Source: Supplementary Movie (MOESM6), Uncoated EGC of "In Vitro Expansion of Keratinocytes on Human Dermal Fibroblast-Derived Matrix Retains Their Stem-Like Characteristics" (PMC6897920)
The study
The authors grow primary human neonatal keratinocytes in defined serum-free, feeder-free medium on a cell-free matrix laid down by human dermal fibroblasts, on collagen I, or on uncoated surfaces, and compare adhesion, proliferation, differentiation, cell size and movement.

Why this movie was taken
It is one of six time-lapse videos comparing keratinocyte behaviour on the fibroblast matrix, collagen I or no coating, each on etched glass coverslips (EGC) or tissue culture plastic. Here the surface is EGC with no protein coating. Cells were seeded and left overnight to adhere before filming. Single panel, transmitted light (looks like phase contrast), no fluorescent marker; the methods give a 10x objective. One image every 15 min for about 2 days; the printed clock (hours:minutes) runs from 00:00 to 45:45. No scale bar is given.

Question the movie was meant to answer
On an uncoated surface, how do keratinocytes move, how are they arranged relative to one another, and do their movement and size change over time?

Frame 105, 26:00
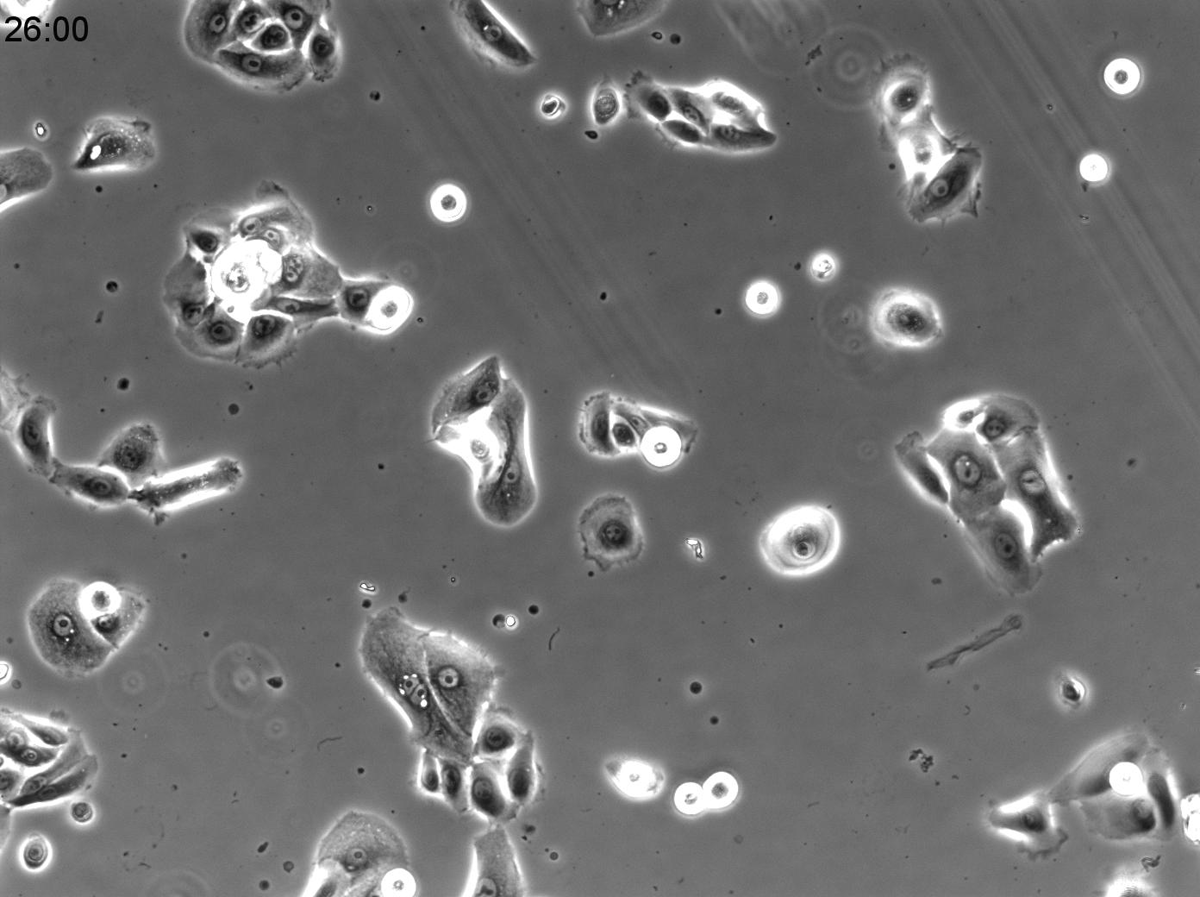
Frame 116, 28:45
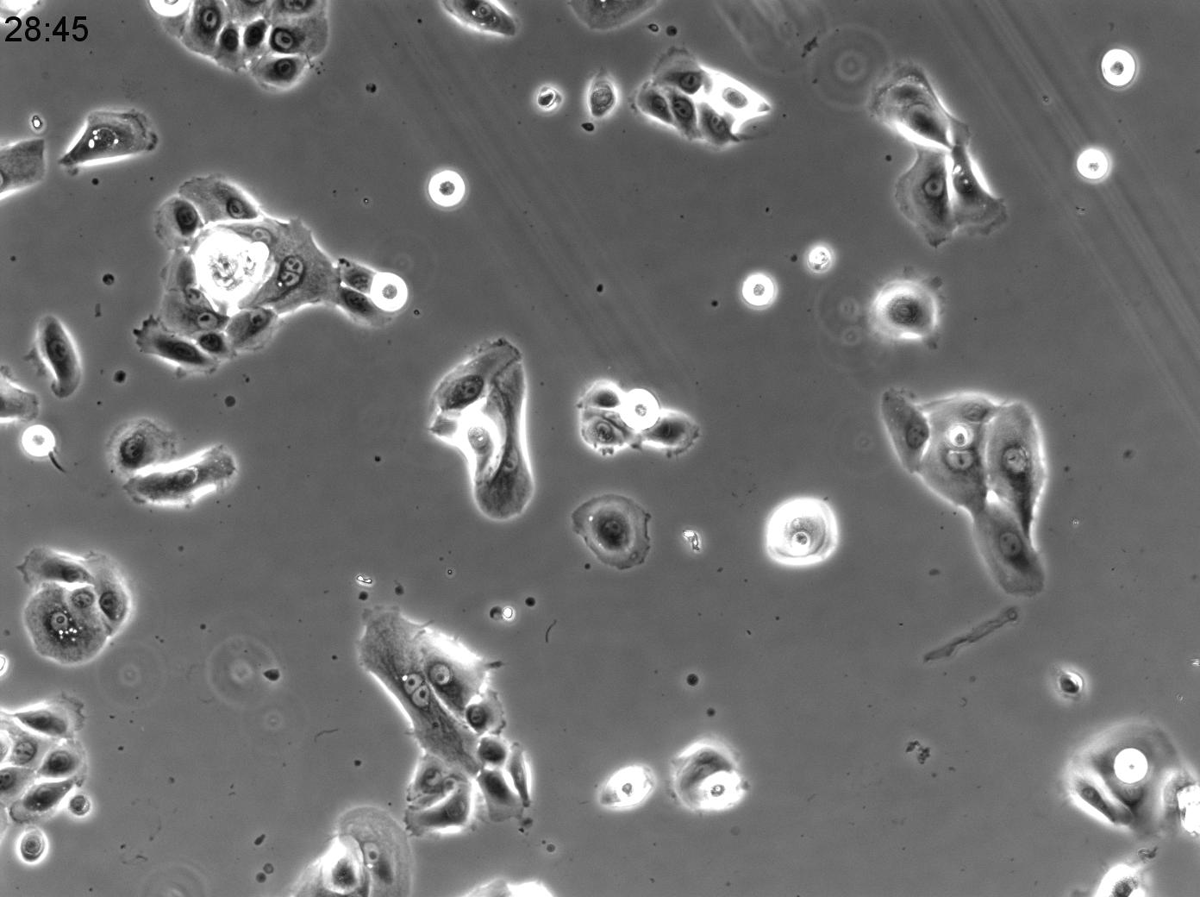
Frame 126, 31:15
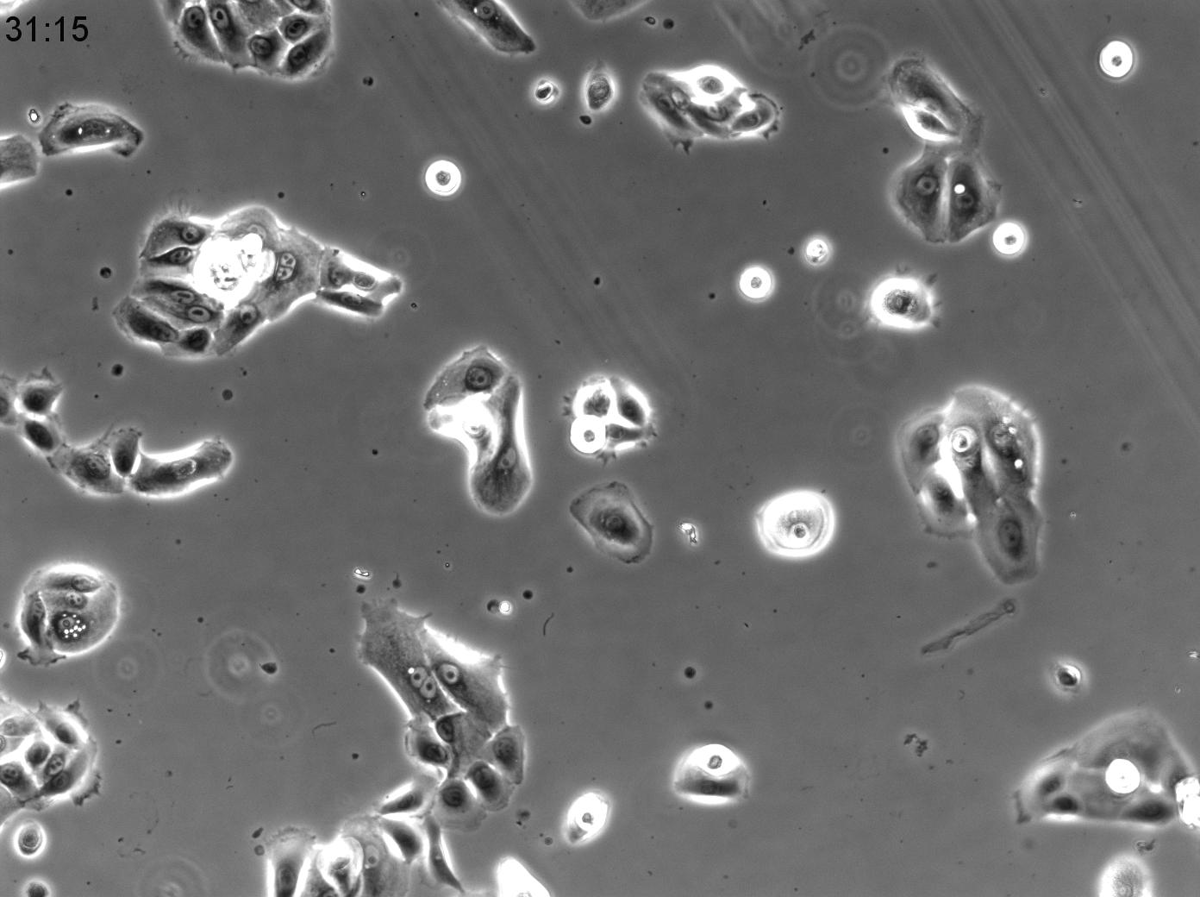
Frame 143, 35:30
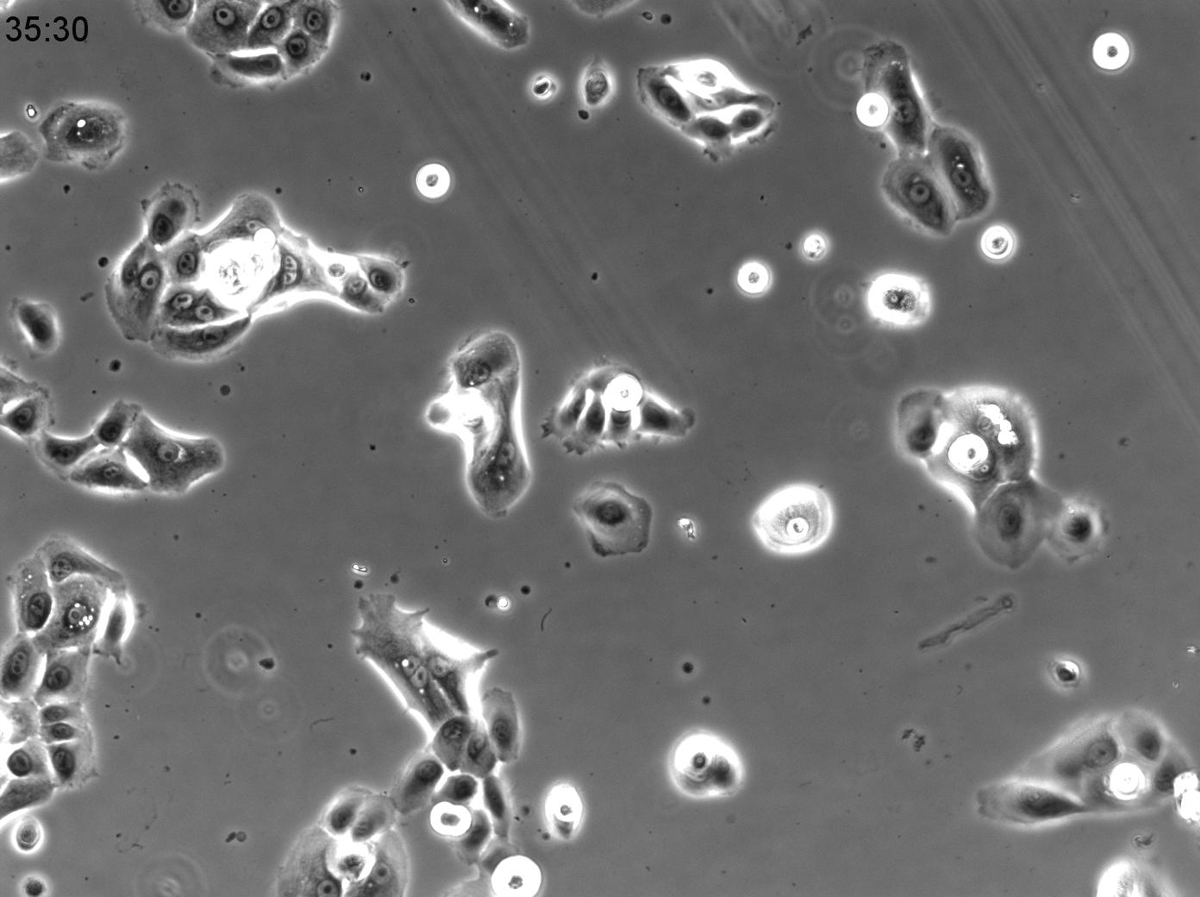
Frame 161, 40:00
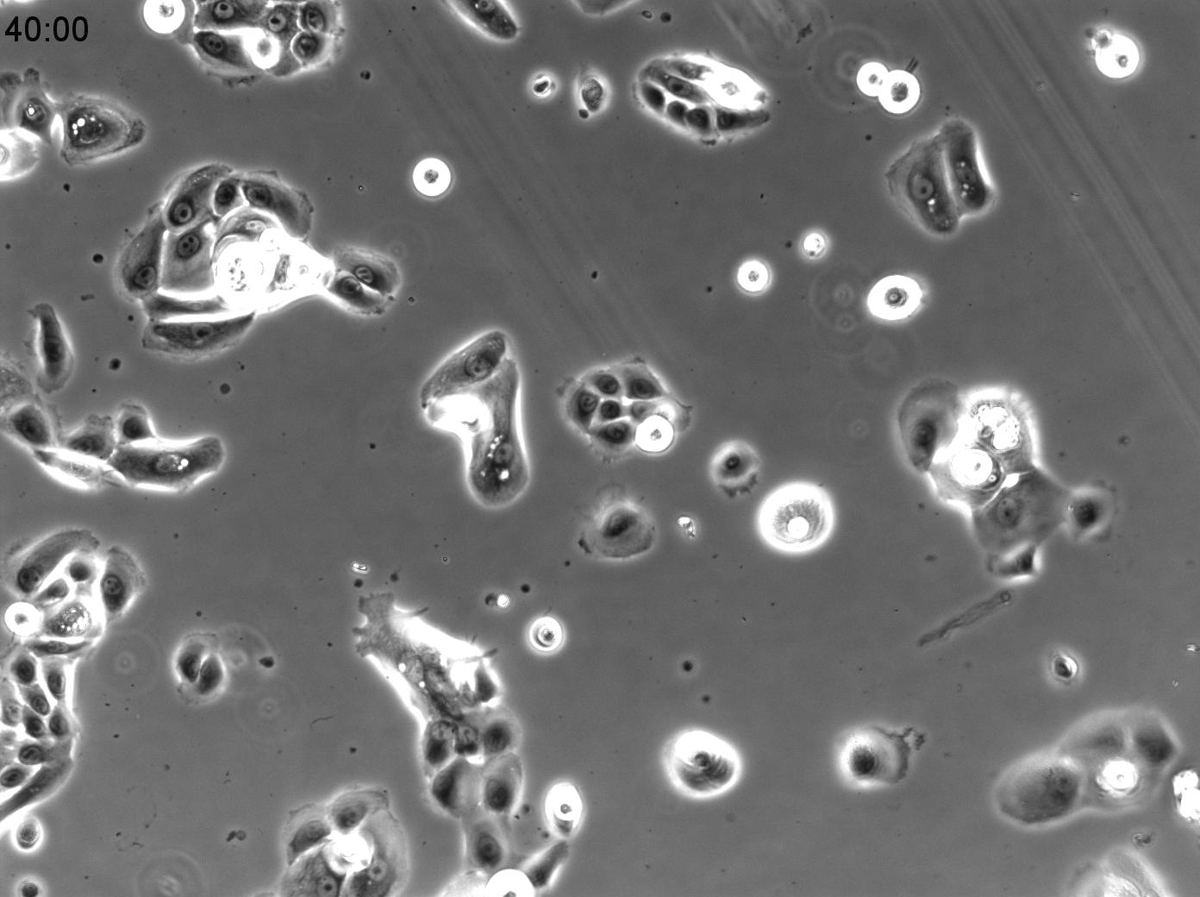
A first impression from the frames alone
A refractile sphere seems to grow from a speck to a nucleus-sized or larger body on or inside a cell of the right-hand group. Seen: the broad cells are clear at 24:15-26:00. A small bright ringed body lies near the nucleus at 27:15-28:45. It is larger at 31:15 and 33:45, and by 35:15-39:00 it is a big sphere with a dark central dot. After 41:45 it merges into a bright mass. It keeps its place in the group while neighbours slide past, so it does not look like a landed sphere, and mitosis does not last this long. Known: poor matrix attachment with intact cadherin contacts can favour cell-in-cell invasion (entosis) in other epithelial cells. Inference: it could be a swelling vacuole, a small member cell being taken into or pushed above the broad cell, or a dying cell. Slow growth from a speck fits a vacuole or a cell rising out of the layer best.

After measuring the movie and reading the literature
A skin cell seems swallowed by its neighbour
In one case in a culture of human skin cells on bare glass, a small bright cell shrinks into a ball against a larger neighbour's nucleus and the ball then widens for hours, as if the neighbour had swallowed it, although the movie cannot prove that the ball is inside.

This is one event, and the test that would settle it, seeing whether the ball is enclosed, cannot be made from one plane of phase contrast. Another test gave a mixed answer, given below.

The first reader saw a bright sphere apparently grow from a speck and favoured a vacuole or a cell rising from the layer. The enlargement is real: about 25 to 41 px wide between 28 h and 38 h, with a dark core for most of that time. Three of thirteen candidate control spheres could be tracked stably and all three stayed constant, so focus or exposure is not the cause.

The origin is different. Followed at every 15-min frame, the body begins as a small bright cell with a dark nucleus, one of two at the top of the group from about frame 74. Between 26:15 and 27:45 it contracts to a ringed ball and moves to the nucleus of the broad cell below; centres close from 42 to 17 px. By eye the group goes from six cells to five plus the ball. Neighbours then slide past while it stays.

Does the ball dent the host nucleus? In pictures, the nuclear edge facing it is flat at frames 115-117 and a dark cup lines it later. The numbers are weaker. Height/width falls from 1.18 to 0.65 during arrival, and the neighbour's nucleus does not do this. But the host nucleus already measured 0.71-0.84 before contact and about 1 again just afterwards. I do not rest the case on that ratio.

The best reading, about 60%, is that one keratinocyte became enclosed by another and the space around it swelled, as in adherent A431 and MCF7 cells. Whether it invaded alive or was taken up dying is untested. The main rival, about 30%, is a cell rounded on top: carried balls exist on uncoated plastic, and the paper shows multilayering on Fib-Mat. A vacuole from nothing is unlikely, although the adjacent broad cell fills with droplets.

None of the five other movies gave a verified repeat, and ringed bodies occur on coated plastic too, so bare glass is not shown to matter.

The passages and figures examined in the source paper do not report it. Entosis in keratinocyte culture was reported in 2015, known here only by citation. What is left as new is one live sequence in primary cells. A membrane dye, z-stack, caspase-3 stain and ROCK inhibitor would decide it.

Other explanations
1) A member cell rounding, differentiating or dying ON TOP of the broad cell and not enclosed (about 30%). For: the cell was already piled up; carried balls in uncoated TCP; the source paper shows multilayered areas on Fib-Mat (Fig 8) and involucrin-positive cells on EGC (Fig 6); nucleus ratio mixed. Against: concentric ring, dark cup, fixed place while neighbours slide past, slow widening. Not excluded.
2) A vacuole arising from nothing in the broad cell (about 7%), part of the first reader's preferred reading. For: the adjacent broad cell fills with growing droplets from about frame 119, so vacuoles may add to the swelling. Against: nucleus-like core and origin in a member cell.
3) Landed debris (under 2%): no arrival from outside in frames 94-117.
4) Mitosis (under 1%): over 10 h and no daughters; a nearby mitosis at frames 152-155 ends in about 1 h.
5) Focus, gain or drift (under 2%): 3 of 3 stably tracked spheres constant.

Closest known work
PMC5624876 (opened, passages), nearest opened: entosis in adherent A431 and MCF7; rounded inner cell in a large vacuole, inner-cell shrinkage, crescent outer nucleus, outer cell rounding late, 1.5-2% of cells, time-lapse of 13 MCF7 cells. Same: shape and order of events. Different: tumour lines and membrane/EM proof; here primary neonatal keratinocytes, one event, phase only. It says HaCaT findings are similar, citing Garanina, Khashba & Onishchenko 2015, 'Stages of Cell Cannibalism - Entosis - in Normal Human Keratinocyte Culture' (seen only as a citation, not opened).
PMC8534218 (opened, passages): HaCaT entosis judged by morphology only.
PMC6695441 (opened, passages): cell-in-cell in 21 normal lines fed heat-killed cells, and in healthy skin biopsies (0.128 per 1000 cells). Different: endpoint staining, dead prey.
PMC9102690 (opened, passages): entosis review; matrix detachment triggers it but is not required.
PMC5505699 (abstract only): mitosis-driven entosis in adherent epithelium.
Left as new: at most one live sequence in primary keratinocytes.

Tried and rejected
First circle tracker locked on the host nucleus; not used for sphere size, only for nucleus position at 106-118. Nuclear height/width as proof of indentation: rejected after a check showed 0.71-0.84 before contact and a check showed about 1 at 119-122. Neighbour-nucleus tracking was unreliable at 94-98 and after 121. Bright-area threshold contaminated by halo before frame 116, so no shrinkage percentage. 10 of 13 automatic control spheres unusable. Fixed windows in other movies lost moving cells; two closer looks found no entry. Searches returned no open paper with the same time-lapse.

